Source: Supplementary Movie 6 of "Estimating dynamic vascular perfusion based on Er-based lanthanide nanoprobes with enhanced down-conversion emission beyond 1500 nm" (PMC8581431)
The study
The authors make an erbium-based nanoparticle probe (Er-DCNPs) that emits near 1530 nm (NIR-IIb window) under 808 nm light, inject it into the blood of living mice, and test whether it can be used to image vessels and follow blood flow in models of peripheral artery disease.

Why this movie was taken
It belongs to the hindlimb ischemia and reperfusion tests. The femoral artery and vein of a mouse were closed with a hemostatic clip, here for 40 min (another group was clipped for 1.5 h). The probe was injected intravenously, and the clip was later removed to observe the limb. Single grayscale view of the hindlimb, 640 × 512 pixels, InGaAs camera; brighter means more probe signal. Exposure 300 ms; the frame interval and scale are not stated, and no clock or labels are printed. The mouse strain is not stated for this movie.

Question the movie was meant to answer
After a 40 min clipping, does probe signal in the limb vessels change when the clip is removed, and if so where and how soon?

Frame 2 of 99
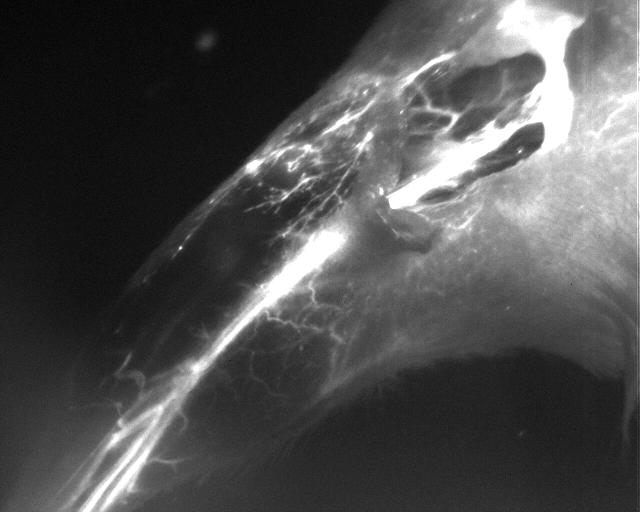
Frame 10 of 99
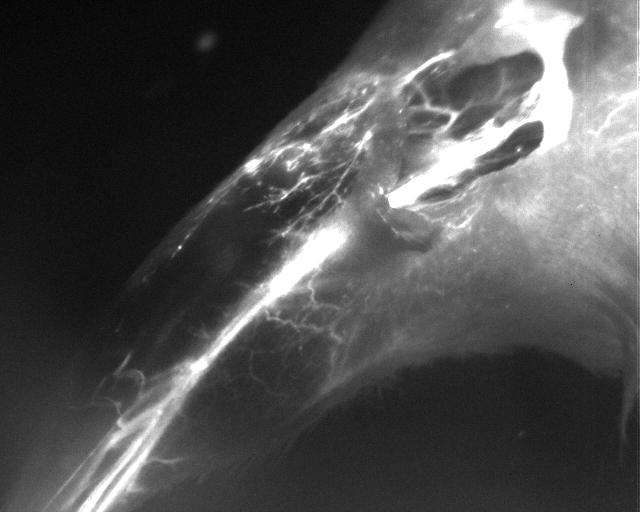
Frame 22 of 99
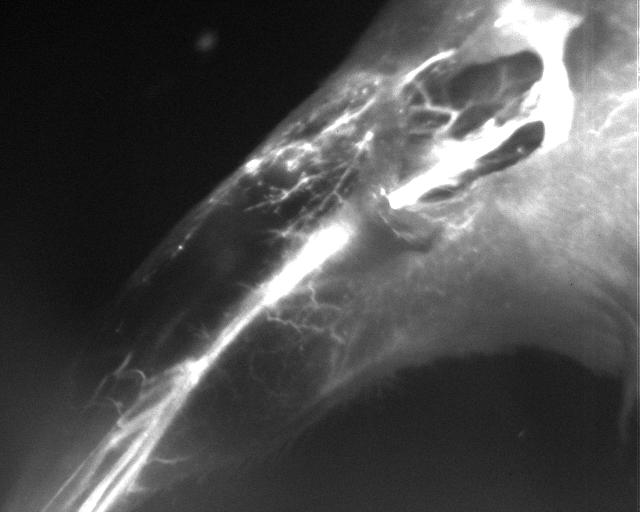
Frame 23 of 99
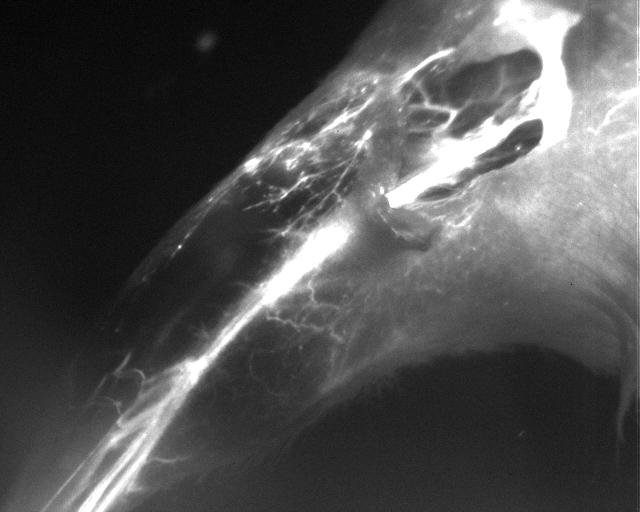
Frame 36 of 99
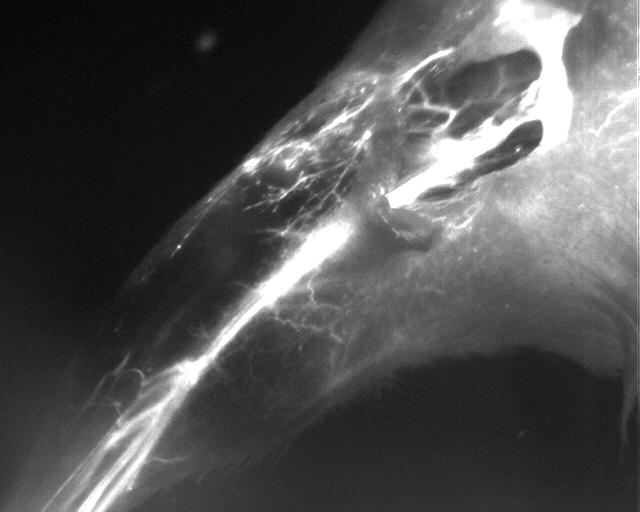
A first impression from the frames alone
Recovery is staggered: trunk first, inner network later, distal outer loop last. Seen: the branch point of the bundle gains from the first frames and reaches half its gain by about frame 23. The inner network strengthens from about frame 42. The outer lower-leg loop refills from about frame 60 and is still gaining at the end. Inference: pressure or resistance recovers in steps, so small and distal vessels fill only after the trunk has gained volume. A threshold (opening pressure) in narrow vessels, or longer transit paths, could produce this order.

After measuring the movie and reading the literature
Late-filling leg vessel may be a vein
After the clip came off one mouse's leg, vessels brightened at different times, and the one that brightened last first lost its old signal and then refilled from one end beside a thinner bright line, as a vein next to an artery would, although no marker proves that identity.

What could not be tested comes first: nothing in these movies identifies a vessel as artery or vein, and the exposure is too long to see a pulse. The vein reading below rests on shape, order and direction in one loop of one mouse.

When a clip is taken off a mouse femoral artery and vein, blood should enter through arteries and return through veins. The first reader saw the trunk brighten first and an outer loop last, and proposed an opening pressure in narrow distal vessels, or longer transit.

The stagger is real. After local motion correction the branch node reaches half its rise at frame 13, inner vessels at 39-55, the loop's upper limb at 74 and its lumen at 86. Whole-frame shifts at 22-23 and 41-42 do not step the loop, though the node, leg branch and inner arc are less clean.

The ordering is wrong as worded. An outer leg vessel farther from the clip rises from the start, and rise time does not grow with distance (13 regions, Spearman -0.32, p 0.28). Of 14 regions, 4 dim then brighten, 6 rise and 4 fall, so this is not simple first filling.

The loop has a thin outer rim and a wide inner lumen. The lumen dims, then refills at 4 of 4 cross-sections; the rim rises early at 2 of 4 and only slightly at the others. The refill creeps along the lumen, frame 80 to about 88 over 20 pixels. New blood replacing old in a vein beside an artery fits best, about 55%. Two streams within one vessel (20%) and constriction then dilation (15%) remain open. A pressure threshold is unlikely for the loop, which already held probe, but is not excluded for the inner vessels.

The 1.5 h movie gives partial support. A bright spot in a thin line moves toward the foot while the adjacent wide vessel fills toward the groin, half-rise 65 to 285. Against this, the thin line starts only faintly brighter, its main rise is not earlier, and the wide front is unordered at its distal end. No matching loop was found there, and Movie 5 is too small to test.

The paper reports signal within 2 s and shows stills without curves; its width figures cover the 1.5 h limb only. PMC7303218 already measured site- and branch-dependent recovery after clipping. What is left is a new case of a known kind: dimming then refilling in 4 of 14 regions, and a hint that venous return lags behind the reported reperfusion.

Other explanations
Exclusive shares for the loop; they sum to 100% with the 55% above.
1. Two streams in one vessel, labelled blood along the outer wall: 20%. For: the rim follows the outer bend and weakens upstream (2 of 4 sections rise only slightly). Against: the rim is bright well before the upstream limb brightens.
2. Constriction then dilation: 15%. For: the bright width narrows then widens. Against: the lumen stays faintly visible beside the rim at frames 10-22 and refills from one end. Width here is labelled width, so not excluded.
3. Opening-pressure threshold: 5% for the loop. Against: the lumen held probe at frame 2. For the inner vessels A, D and E, which strengthen at about 30-55, it is not excluded (about 25%); A already held some probe at frame 2.
4. Movement or focus: 5% for the loop (smooth after registration); a possible contributor at 34 and 42 in node, leg branch and D.
Contributor, not a rival: rising background explains part of the contrast loss in B and C.

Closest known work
PMC7303218 (LZ-1105, Nat Commun 2020; opened, passages only) is nearest. Same: clip on femoral artery and vein, probe injected, clip removed, NIR-II movie; recovery time and flow speed at front, middle and end sites and in branch vessels; fronts in 'occluded veins'. Differs: 1-12 h clips, another dye. Left as new: the dim-then-refill of 4 of 14 regions and the rim-and-lumen timing of one loop after 40 min; neither was found in the passages read, and its supplementary branch-vessel figures were not opened. PMC8581431 (source paper; opened): site-by-site delay in the 1.5 h limb. PMC2626246 (not opened; abstract): ICG time-series mapping in ischaemic hindlimb. PMC5705208 (not opened; abstract): cardiac capillary no-reflow. Arterial then venous filling is textbook angiography (established knowledge).

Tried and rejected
Mid-trunk intensity: saturated, not interpreted. Frame 1: different limb position with clip on, excluded. First movie 7 trunk line: misplaced, redrawn. 'Thin line 15 -> 31 by frame 41' in movie 7: withdrawn, because the mean included a passing bright spot; medians gave only a faint early line. Averaged loop arch: mixes rim and lumen and hides the dip, so replaced by cross-sections. Half-rise for B, C and loop rim: not meaningful onsets. Width against onset: not tested, because labelled width changes with filling. Frame clock: not recovered. Eight searches gave no closer match than PMC7303218.

